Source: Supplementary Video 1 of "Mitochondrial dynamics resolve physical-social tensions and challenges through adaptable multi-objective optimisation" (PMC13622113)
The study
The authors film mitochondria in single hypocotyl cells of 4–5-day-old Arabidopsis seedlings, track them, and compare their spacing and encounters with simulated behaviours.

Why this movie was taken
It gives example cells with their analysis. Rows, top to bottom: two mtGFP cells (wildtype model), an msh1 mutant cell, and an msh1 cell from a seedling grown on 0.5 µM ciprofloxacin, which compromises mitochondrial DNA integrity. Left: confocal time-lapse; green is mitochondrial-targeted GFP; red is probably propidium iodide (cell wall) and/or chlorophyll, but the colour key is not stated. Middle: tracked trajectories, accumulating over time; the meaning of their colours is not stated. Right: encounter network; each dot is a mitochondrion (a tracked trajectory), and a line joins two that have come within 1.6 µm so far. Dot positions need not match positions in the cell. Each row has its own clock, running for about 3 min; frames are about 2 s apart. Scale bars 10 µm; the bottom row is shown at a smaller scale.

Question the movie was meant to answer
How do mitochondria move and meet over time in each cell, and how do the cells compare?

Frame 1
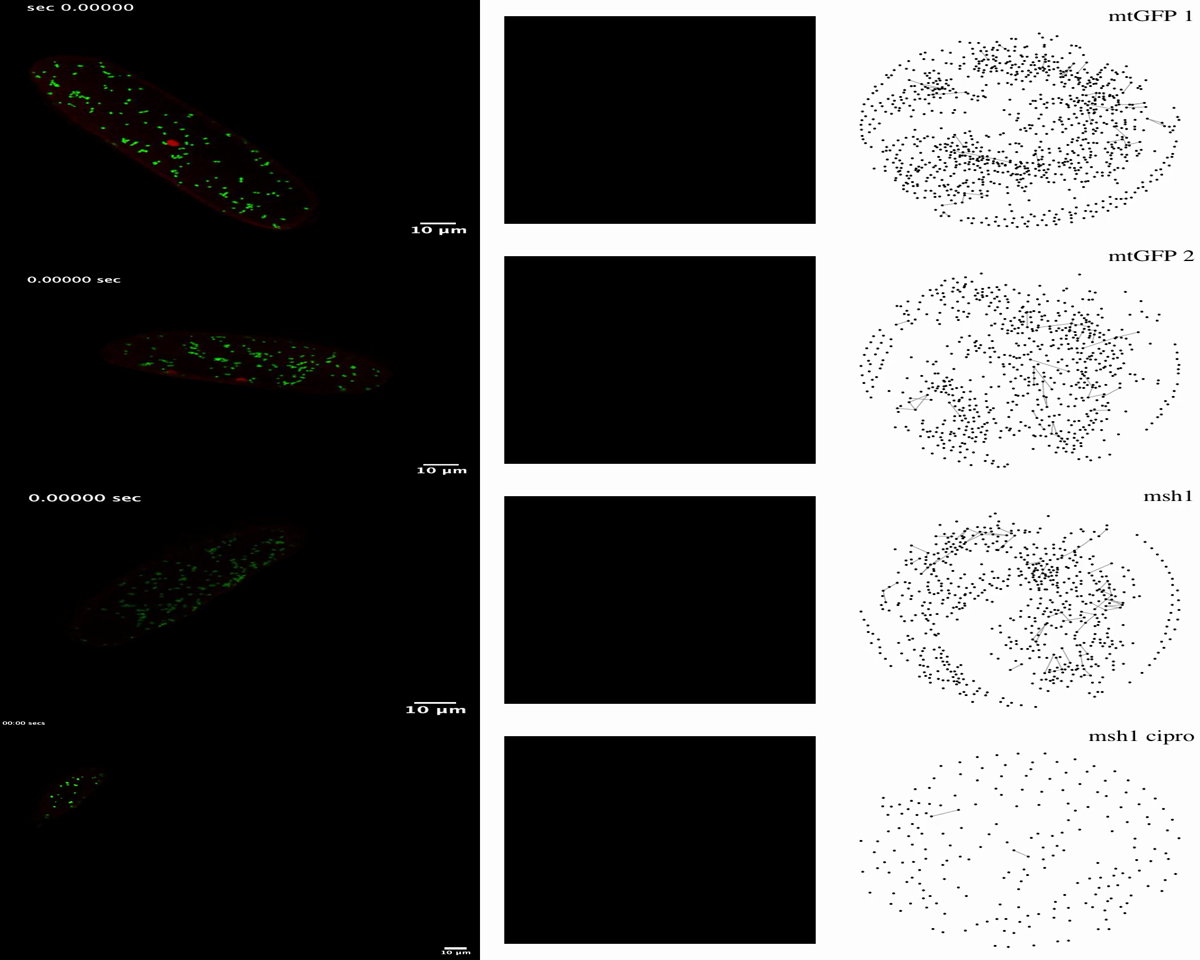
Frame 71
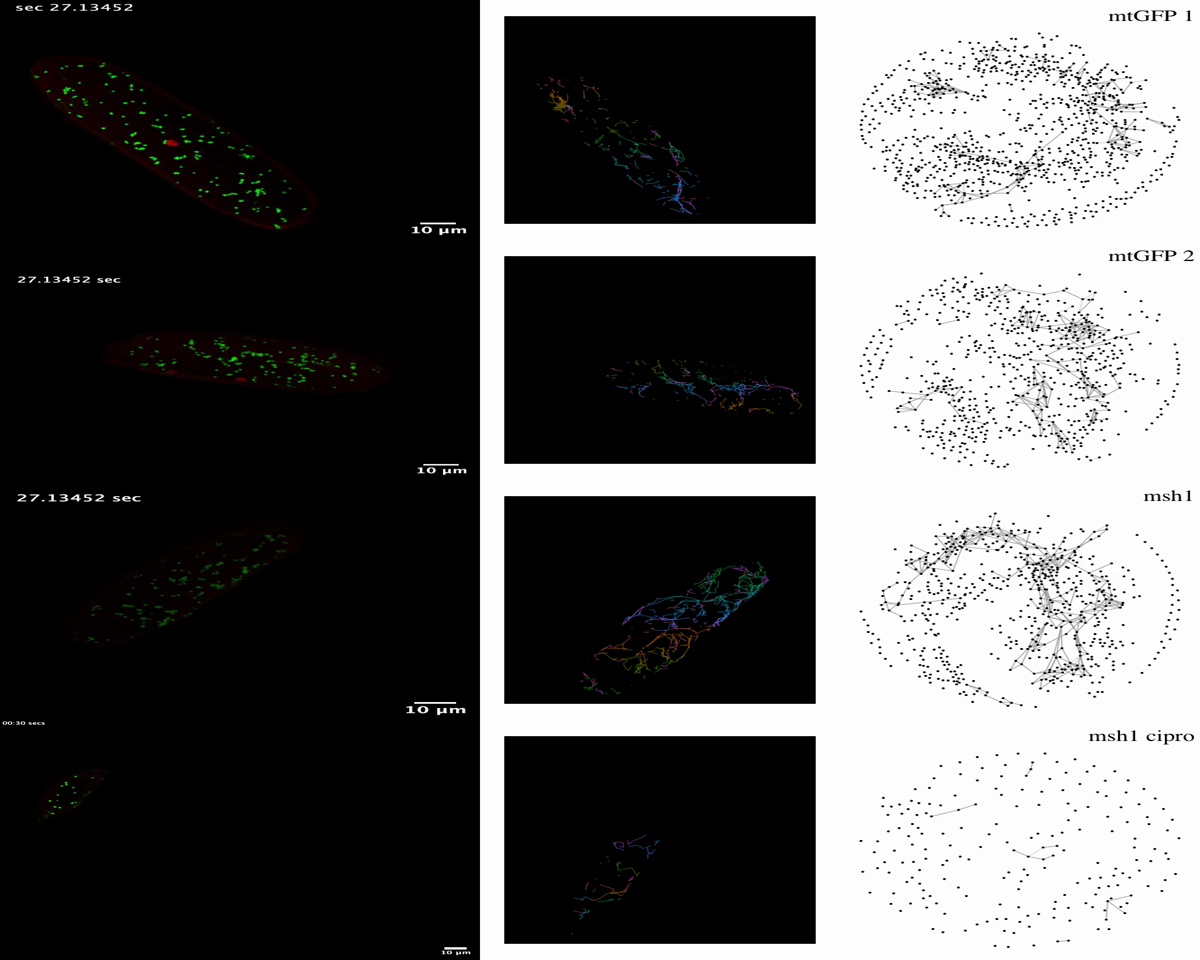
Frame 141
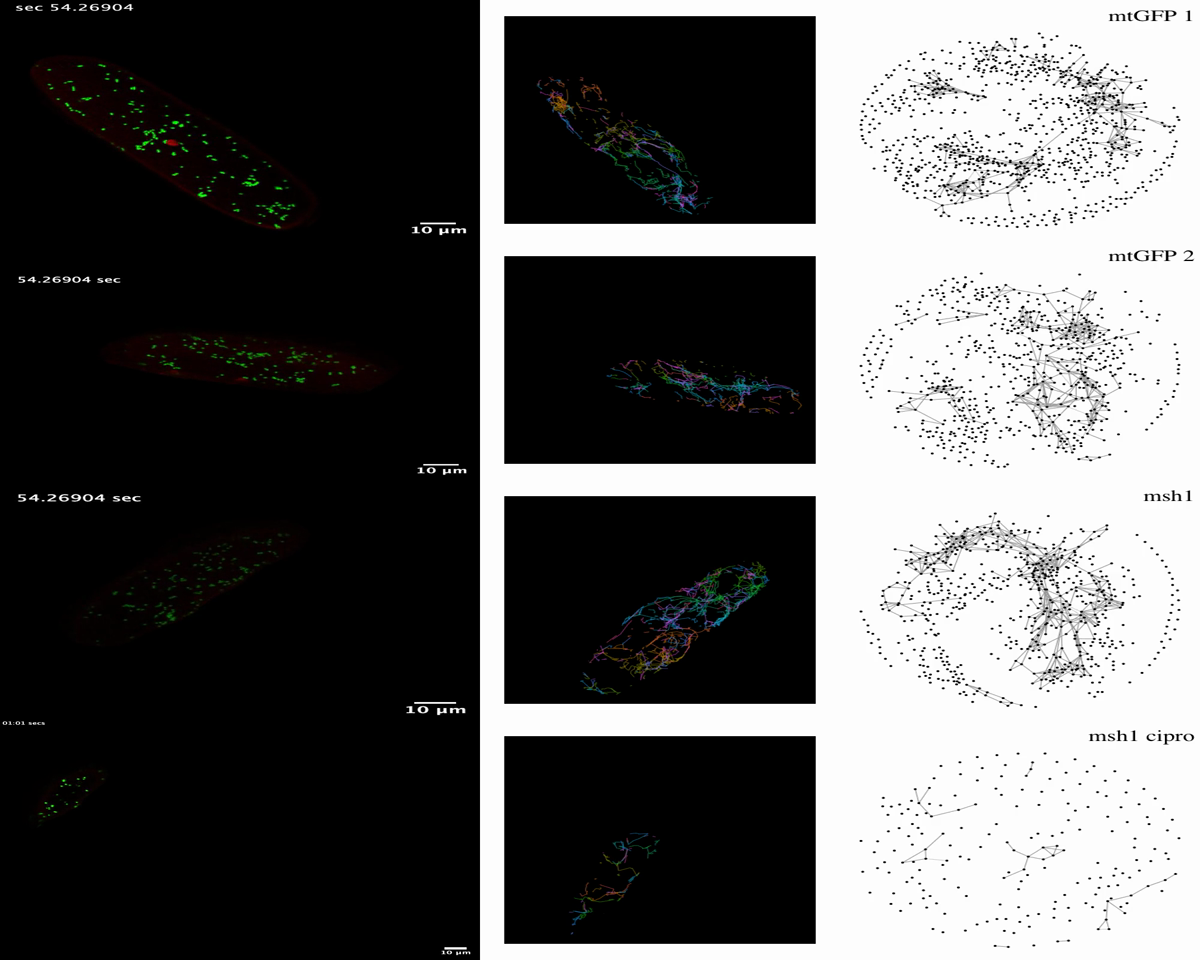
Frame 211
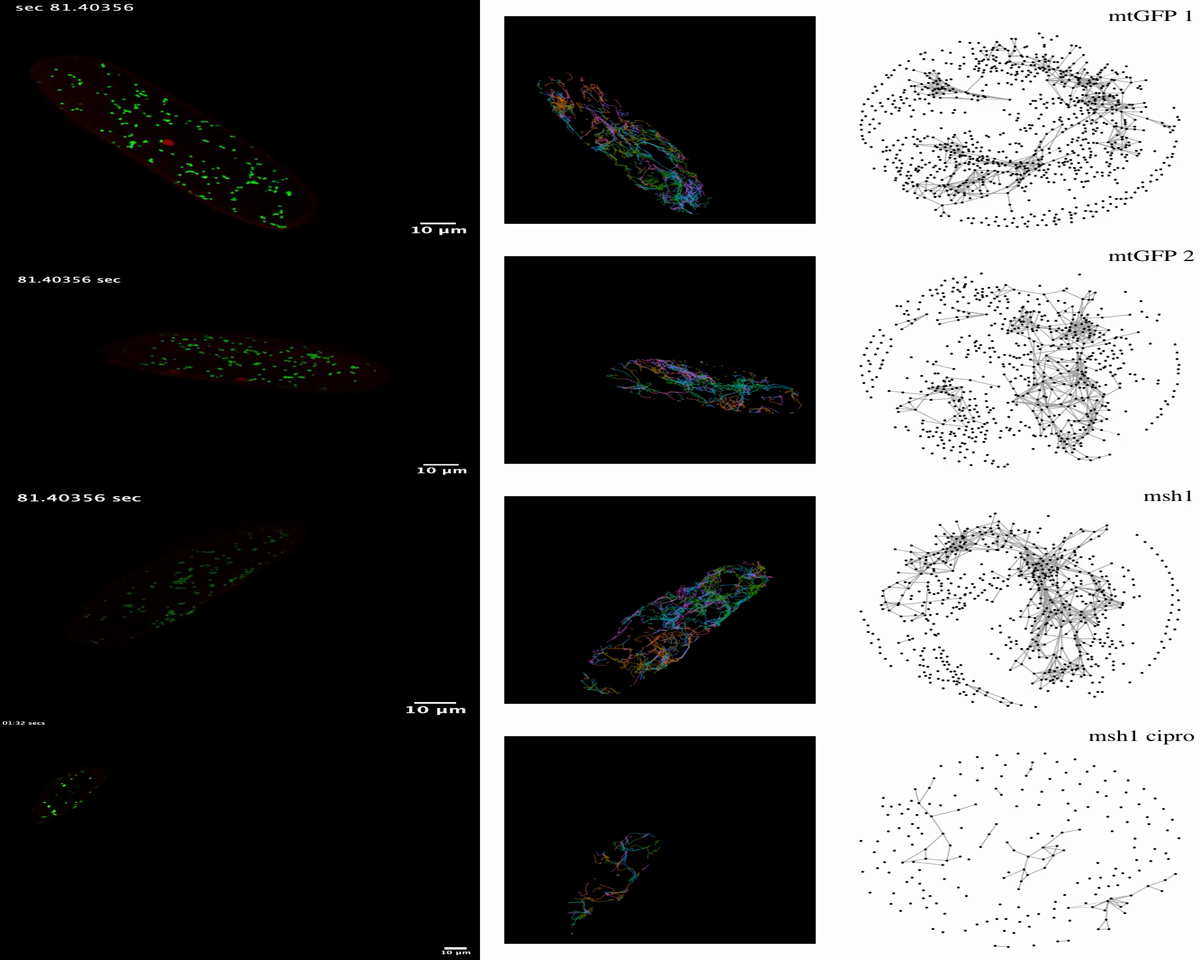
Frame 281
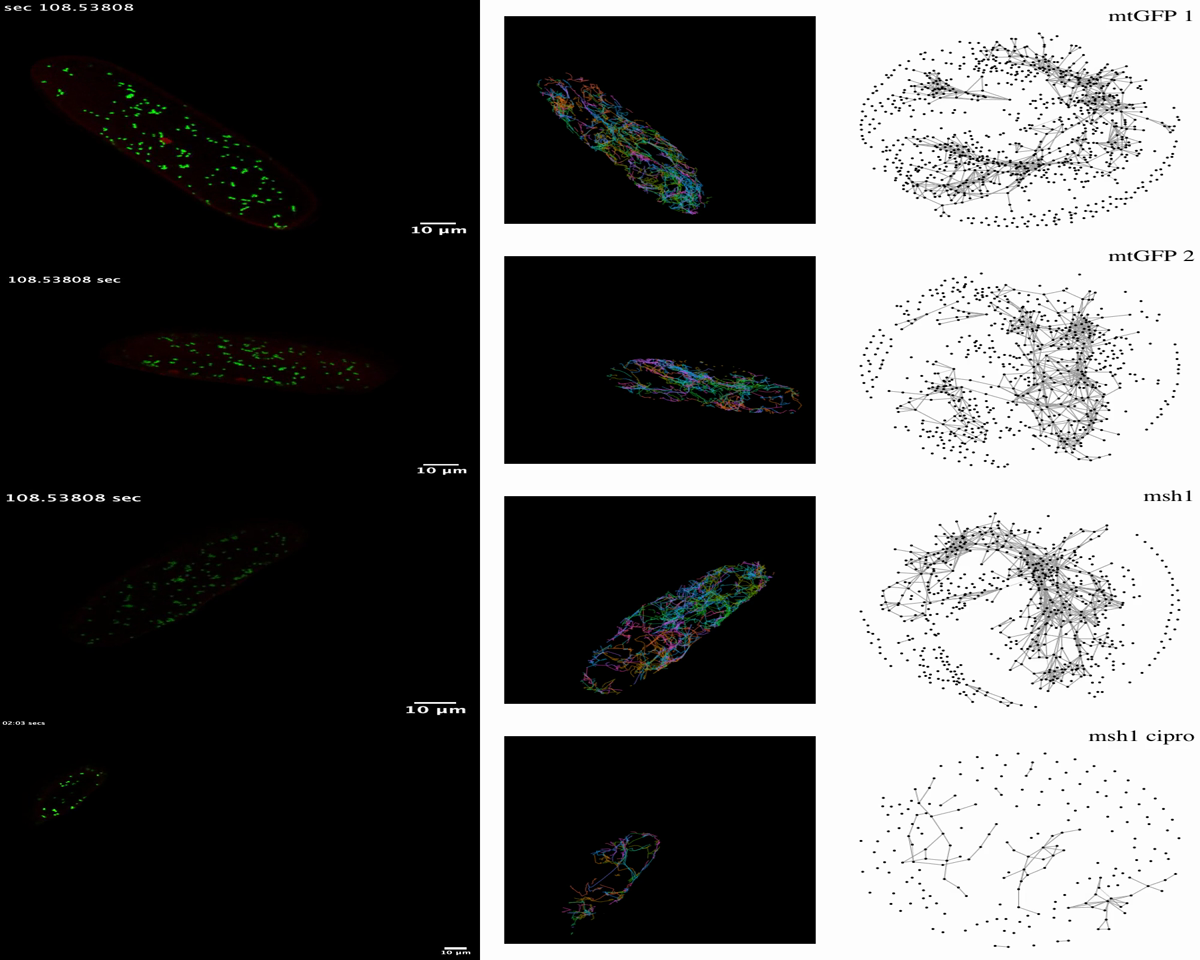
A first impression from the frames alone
Mitochondria in both wildtype cells speed up over the first 100 s or so while msh1 mitochondria start fast and stay steady. Seen: early wildtype tracks are mostly points and short strokes, then become a long-range mesh; the notes put the gain at more than twofold in both cells and nearly threefold in the first. msh1 tracks form a mesh within the first 30 s and its pace does not change. Inference: wildtype cells may be recovering from mounting or responding to the laser, or msh1 may already sit in an activated motility state. Motion changing within the recording would break the stationarity that many simulated encounter models assume, and would bias comparisons of encounter networks taken at one time.

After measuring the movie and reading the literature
Mitochondria in two filmed plant cells speed up
In two of two wildtype plant cells in this movie the typical mitochondrion moved about twice as fast after roughly a minute of filming as at the start, while the one mutant cell and the one drug-treated mutant cell did not change; the cause is untested.

Plant mitochondria mostly ride actin filaments or jiggle in place, and the models fitted to such movies assume that this mix is steady. The first reader thought it was not: both wildtype cells seemed to speed up while msh1 stayed level.

What is not tested comes first. There are two wildtype cells, one msh1 cell and one msh1-cipro cell, all chosen as examples, and no recording varies light, waiting time or genotype with replication. Cause and genotype dependence cannot be decided here.

The observation itself holds. Measured independently of the authors' tracks, the median step speed after 70 s is 2.4 times that of the first 19 s in wildtype 1 and 2.1 times in wildtype 2; it is 0.97 in msh1 and 0.95 in msh1-cipro. Image correlation without tracking agrees for the first three rows. Cell outlines hardly move, artificial dimming does not remove the rise, and the authors' simulations are flat. Nothing like it recurs later in the same cells.

Two of my readings had to be narrowed. I first thought that parked mitochondria were being recruited at unchanged running speed; a direct test favours the whole speed distribution scaling up, including slow steps. And the rise is uneven in wildtype 2, nearly absent at one end. Nor is msh1 fast from the start: it sits at the level wildtype 2 reaches later.

A transient from the procedure is the likeliest cause. Seedlings were stained, covered and filmed within 10 min to limit hypoxia and stress. A plastid that begins to shift at about 60-80 s suggests, on one object, that the cytoplasm as a whole is mobilised. But a recovery that starts with the recording twice is a coincidence, and the known light response I could open takes 20-30 min in another species. Focus is not excluded: speed correlates with green signal early on, though in opposite directions in the two cells. Chance fluctuation is also possible.

The paper does not report it. Speeds are pooled without a time axis, statistics cover 200 s, and simulations, unlike cells, are given a 200-s settling period; all supplement pages were viewed, main figures only as legends. The nearest paper, PMC8136767, warns of light and handling stress but pools speed over frames in the passages read. What remains is a modest, useful caution: plot speed against time in every cell of the public tracks before comparing lines.

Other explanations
1. Slow spontaneous fluctuation caught twice: about 25%. For: two chosen cells; row 2 rise is regional. Against: nothing similar later in either cell or in msh1.
2. Focus moving from static cortex to streaming cytoplasm: about 13%. For: single plane; green in row 2 varies 0.81-1.14; speed and green correlate over the first 108 s. Against: opposite signs in the two cells and none frame to frame; row 1 sharpness, spot count and outline near constant. Not excluded, especially in row 2.
3. Drift, bleaching, noise or linking: under 2%. Against: checks.
4. Separate question, does msh1 differ by genotype: about 10%. For: 1 of 1 msh1 and 1 of 1 msh1-cipro are flat. Against: n = 1 each; msh1 is not faster than wildtype plateaus; pooled speeds are similar or slightly lower in msh1 (PMC9467644). Different waiting time or preview scanning would give the same picture.

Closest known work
Nearest: PMC8136767 (opened, passages and Methods). Same: group, preparation, wildtype hypocotyl; warns that light, physical stress and hypoxia can perturb motion; simulations initialised for 1000 frames. Differs: speeds pooled over all frames; networks, not speed, followed over time in the passages read. What is left as new: a measured doubling of motility within the recording in two cells.
PMC9467644 (opened, passages): msh1 against wildtype, speed averaged over the video, msh1 median slightly lower and not significant; network statistics by time window only.
PMC10095876 (opened, passages): same imaging; no speed-time analysis in them.
PMC7935954 (opened, passages): actin-based directional motion and wiggling; cites motility loss under long weak blue light, the opposite direction.
PMC7154820 (opened, passages): light-induced streaming in Vallisneria, 20-30 min of red light, much slower.
PMC2435237 (opened, passages): needle touch on Arabidopsis epidermis, local reorganisation in minutes, dispersal on removal.
PMC13012880 (opened, passages): mitochondrial speed raised after high light with limited gas exchange, then back to baseline.

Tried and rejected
Recruitment at constant speed: fits worse than uniform scaling in 2 of 2 cells. Stage drift: the first registration gave 4-6 px in row 1 but followed the plastid; outlines move 0.6 px or less. Dimness. Link distance: 1.5, 3 and 4 µm all show the rise in both wildtype cells, though with 4 µm row 2's moving share first dips from 0.20 to 0.17. Travelling wave of activation: row 1 ends are active before mid-cell, row 2 gains mainly on one side; not claimed. The first matched-track script crashed at row 3 and was repaired. Row 4 is weak (about 20 spots). Searches on light, mounting, touch and calcium effects found no matching report among the titles and openings shown.

